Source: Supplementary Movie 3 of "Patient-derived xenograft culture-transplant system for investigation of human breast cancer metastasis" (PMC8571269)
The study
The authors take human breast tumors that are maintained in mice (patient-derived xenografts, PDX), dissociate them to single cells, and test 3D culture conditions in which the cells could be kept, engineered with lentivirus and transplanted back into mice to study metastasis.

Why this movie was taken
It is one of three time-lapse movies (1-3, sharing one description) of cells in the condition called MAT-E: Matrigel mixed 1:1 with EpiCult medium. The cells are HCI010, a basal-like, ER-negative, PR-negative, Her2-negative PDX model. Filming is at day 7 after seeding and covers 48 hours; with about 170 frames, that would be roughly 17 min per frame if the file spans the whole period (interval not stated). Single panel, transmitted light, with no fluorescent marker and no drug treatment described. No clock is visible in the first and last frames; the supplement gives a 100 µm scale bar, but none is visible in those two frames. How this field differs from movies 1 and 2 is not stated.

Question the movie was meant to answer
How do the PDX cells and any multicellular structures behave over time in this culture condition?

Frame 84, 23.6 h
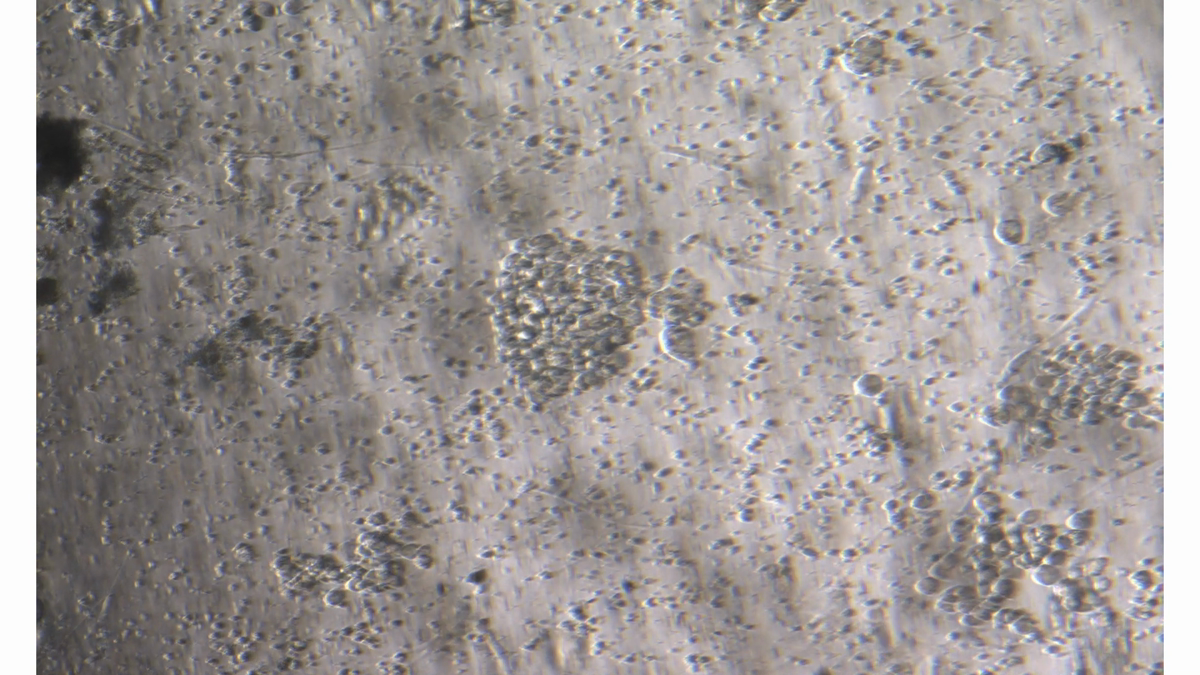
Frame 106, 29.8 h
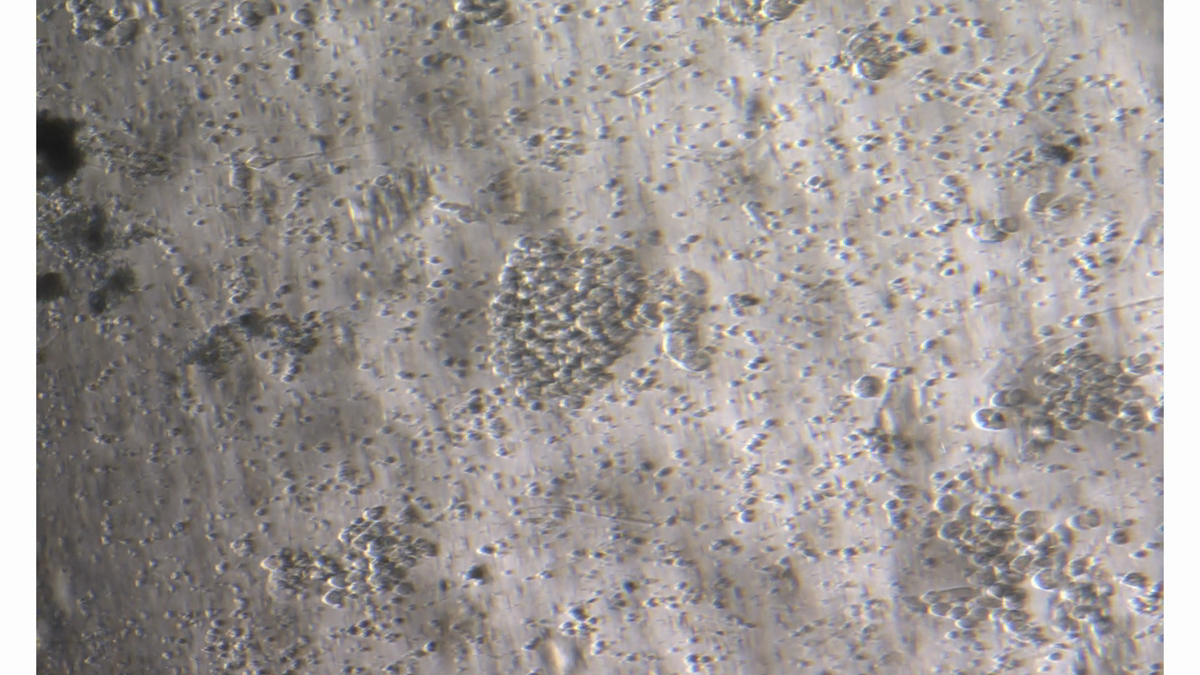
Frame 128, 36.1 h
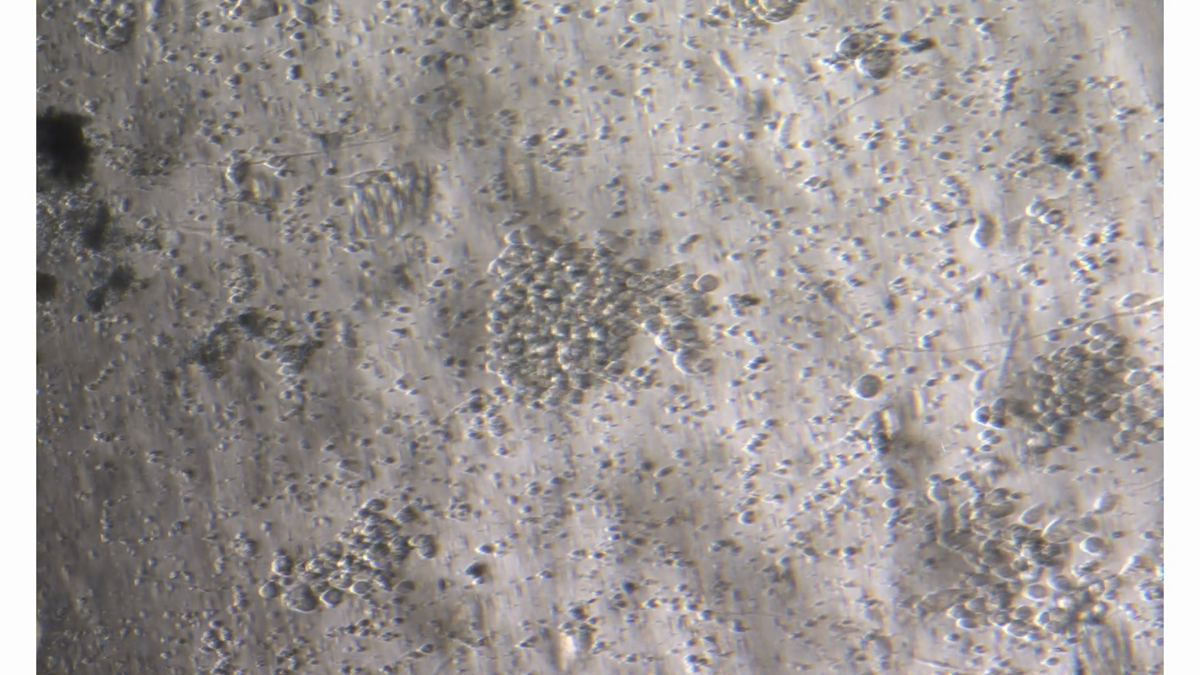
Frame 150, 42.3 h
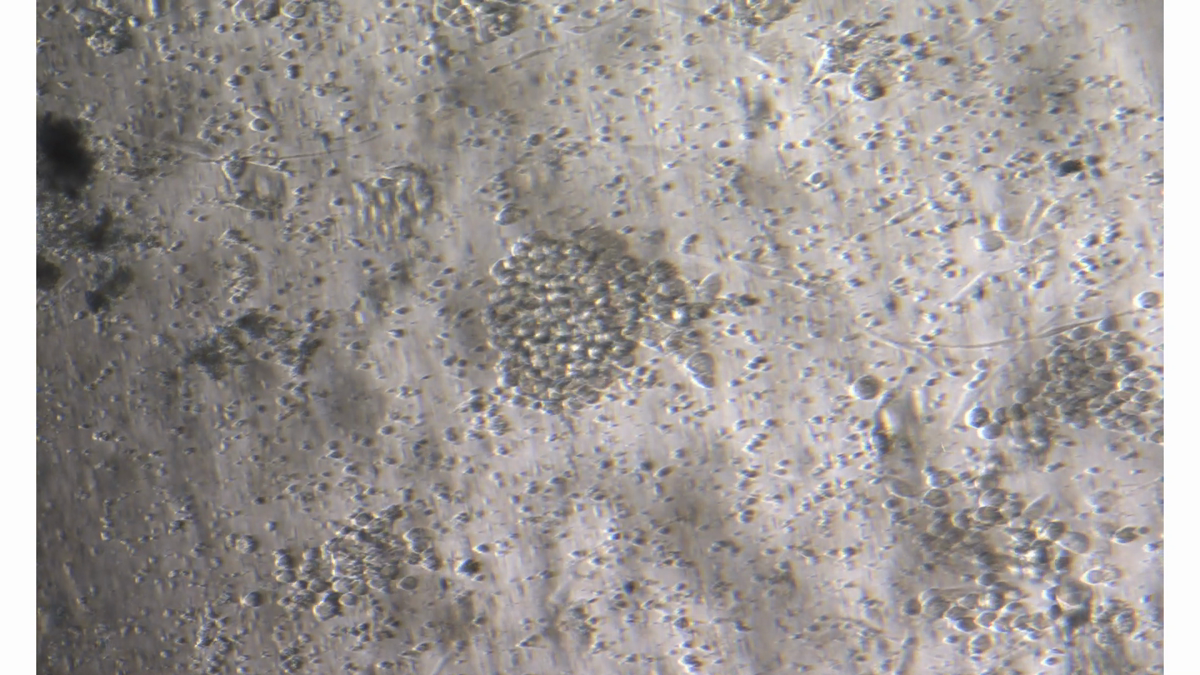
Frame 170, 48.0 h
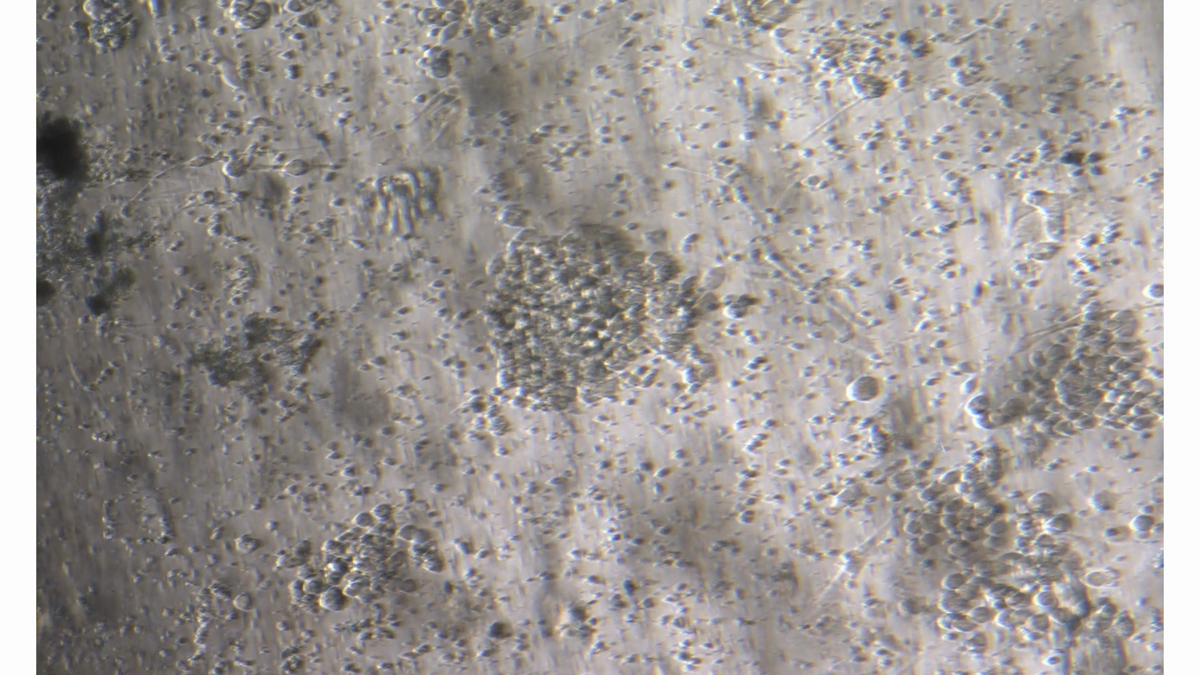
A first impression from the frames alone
A single spindle cell may commute from one tumor cluster to another. Seen: a spindle cell leaves the central cluster by 29.3 h, reverses, and blurs at the border of the upper-left group by about 33.5 h. A slender or rounded cell then lies along the top of that group at about 36-41 h, and a rounded body with thin processes lies just beyond it at 43.7-46.6 h. Inference: if this is one cell, it visits two clusters in sequence and alternates round and stretched forms, a possible route for exchanging signals, matrix enzymes or vesicles between clusters. Continuity is broken when it blurs, so identity is not proven.

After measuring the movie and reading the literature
A roaming spindle cell probably touches two clusters
In one of three movies of human breast tumor cells in gel, one crawling spindle-shaped cell probably touched one cell cluster, crossed a short gap and stayed for hours along a second, but its identity is followed by eye through a blurred interval, and nothing shows that it carries signals between clusters.

The count is one: one probable passage between two clusters, by one cell, in one of three movies. The tests that would settle it, namely species labels, depth tracking and inert beads, cannot be run on these files. The automatic continuity test was run, and in the critical interval it found nothing above noise.

What is seen by eye is fairly clear. A slender cell sits on the upper-left edge of the central cluster from about 25 h, stretches out, is free at 29.3 h, turns back at about 30-31 h, then rounds up and reaches the upper-left group at 32-33 h. It is lost for three frames, about 50 minutes. A thin tail then lies where it went in, and a body crosses the group and emerges as a spindle at the top left at 36 h. It stays along the top, steps off, returns, and at 46-48 h moves left toward another group. A second body is seen beside it on the group, although its template match weakens. I put one cell through the gap at about 80%, and one cell for the whole track at about 68%, because of four later large steps. Drift is at most half a pixel.

'Commute' is too strong. The cell probably arrived at the central cluster from the gel on the right (f78-81) and does not return to that cluster after f110. Whether the visit is chance is open. The gap is only about one stretched cell length, and other spindle cells cross the area, but an isotropic random walk reached the second group in only 4.7% of runs within 30 frames and 17% within 80. That model omits the cell's persistence, the cell was picked because it crossed, and motile cells were not counted. Exchange of signals, enzymes or vesicles is untested.

The other two movies show spindle cells near clusters but no complete transit (0 of 2).

The source paper uses these movies for sphere growth; the passages searched, Fig. 1 and Supplementary Fig. 1 do not mention or plot such cells. HCI010 spheres were 98.8% human, so a rare mouse fibroblast or a mesenchymal-like tumor cell both remain possible. The nearest paper opened, PMC10805323, shows mammary fibroblasts migrating to and contacting organoids in Matrigel; rounded-elongated switching is also known (PMC4423130). What remains new is a single probable sequential contact.

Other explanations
1. Two cells: the traveller stays hidden from f119 and another cell emerges at f125-128. About 20%. For: blurred interval, no automatic signal. Against: tail and crossing body at f122-127, resident still seen.
2. Swap at a later large step (f149, f155, f164). About 15%. Against: only one non-resident slender or round cell is seen there in each frame.
3. Focus or stage artefact: under 3%. Drift is at most 0.5 px.
4. Identity. Mouse stromal fibroblast, about 55%: the cells come from a dissociated xenograft, the shape fits, and a sparse mouse gate is plotted. Mesenchymal-like human tumor cell, about 40%: HCI010 spheres were 98.8% human. Not testable here.
5. Attraction to clusters rather than chance: about 25%. For: about 13 h along the second group, with at least one excursion off it (f118-163), and the low random-walk figures. Against: one track, unknown depth, chosen after the fact.

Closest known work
Nearest, opened: PMC10805323. Mammary fibroblasts in Matrigel migrate towards epithelial organoids, contact all of them (59 of 59) and stay during branching. Same: mobile stromal cells contacting epithelial clusters in 3D gel, by time-lapse. Differs: added and labelled fibroblasts, lasting contact, no sequential visit to two organoids in the passages read. Left as new: one probable sequential contact with two clusters by an unlabelled cell.
PMC4423130 (opened): rounded and elongated cancer cell modes in 3D gel are interchangeable; drug-induced and scored as population fractions. Covers the shape change.
PMC10216787 (opened): live imaging of prostate xenograft organoids; the search words returned nothing on cells moving between organoids.
Abstract openings only: PMC7600195 (cancer cells recruited by fibroblasts) and PMC9849137 (T cells engaging organoids serially).

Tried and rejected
Automatic tracking through the gap: failed, signal within null. Template matching of the resident body: strong only at f105-111. Drift as a cause: rejected. Resident body as the source of the later spindle: disfavored by eye, since both are seen together at f128-150. My earlier statement that one visit is 'expected' by chance: withdrawn, because motile cells were not counted and the isotropic walk gave only 4.7% and 17%. Dwell against mock discs or beads: not run. Speed in micrometers: not given, no scale in the file.

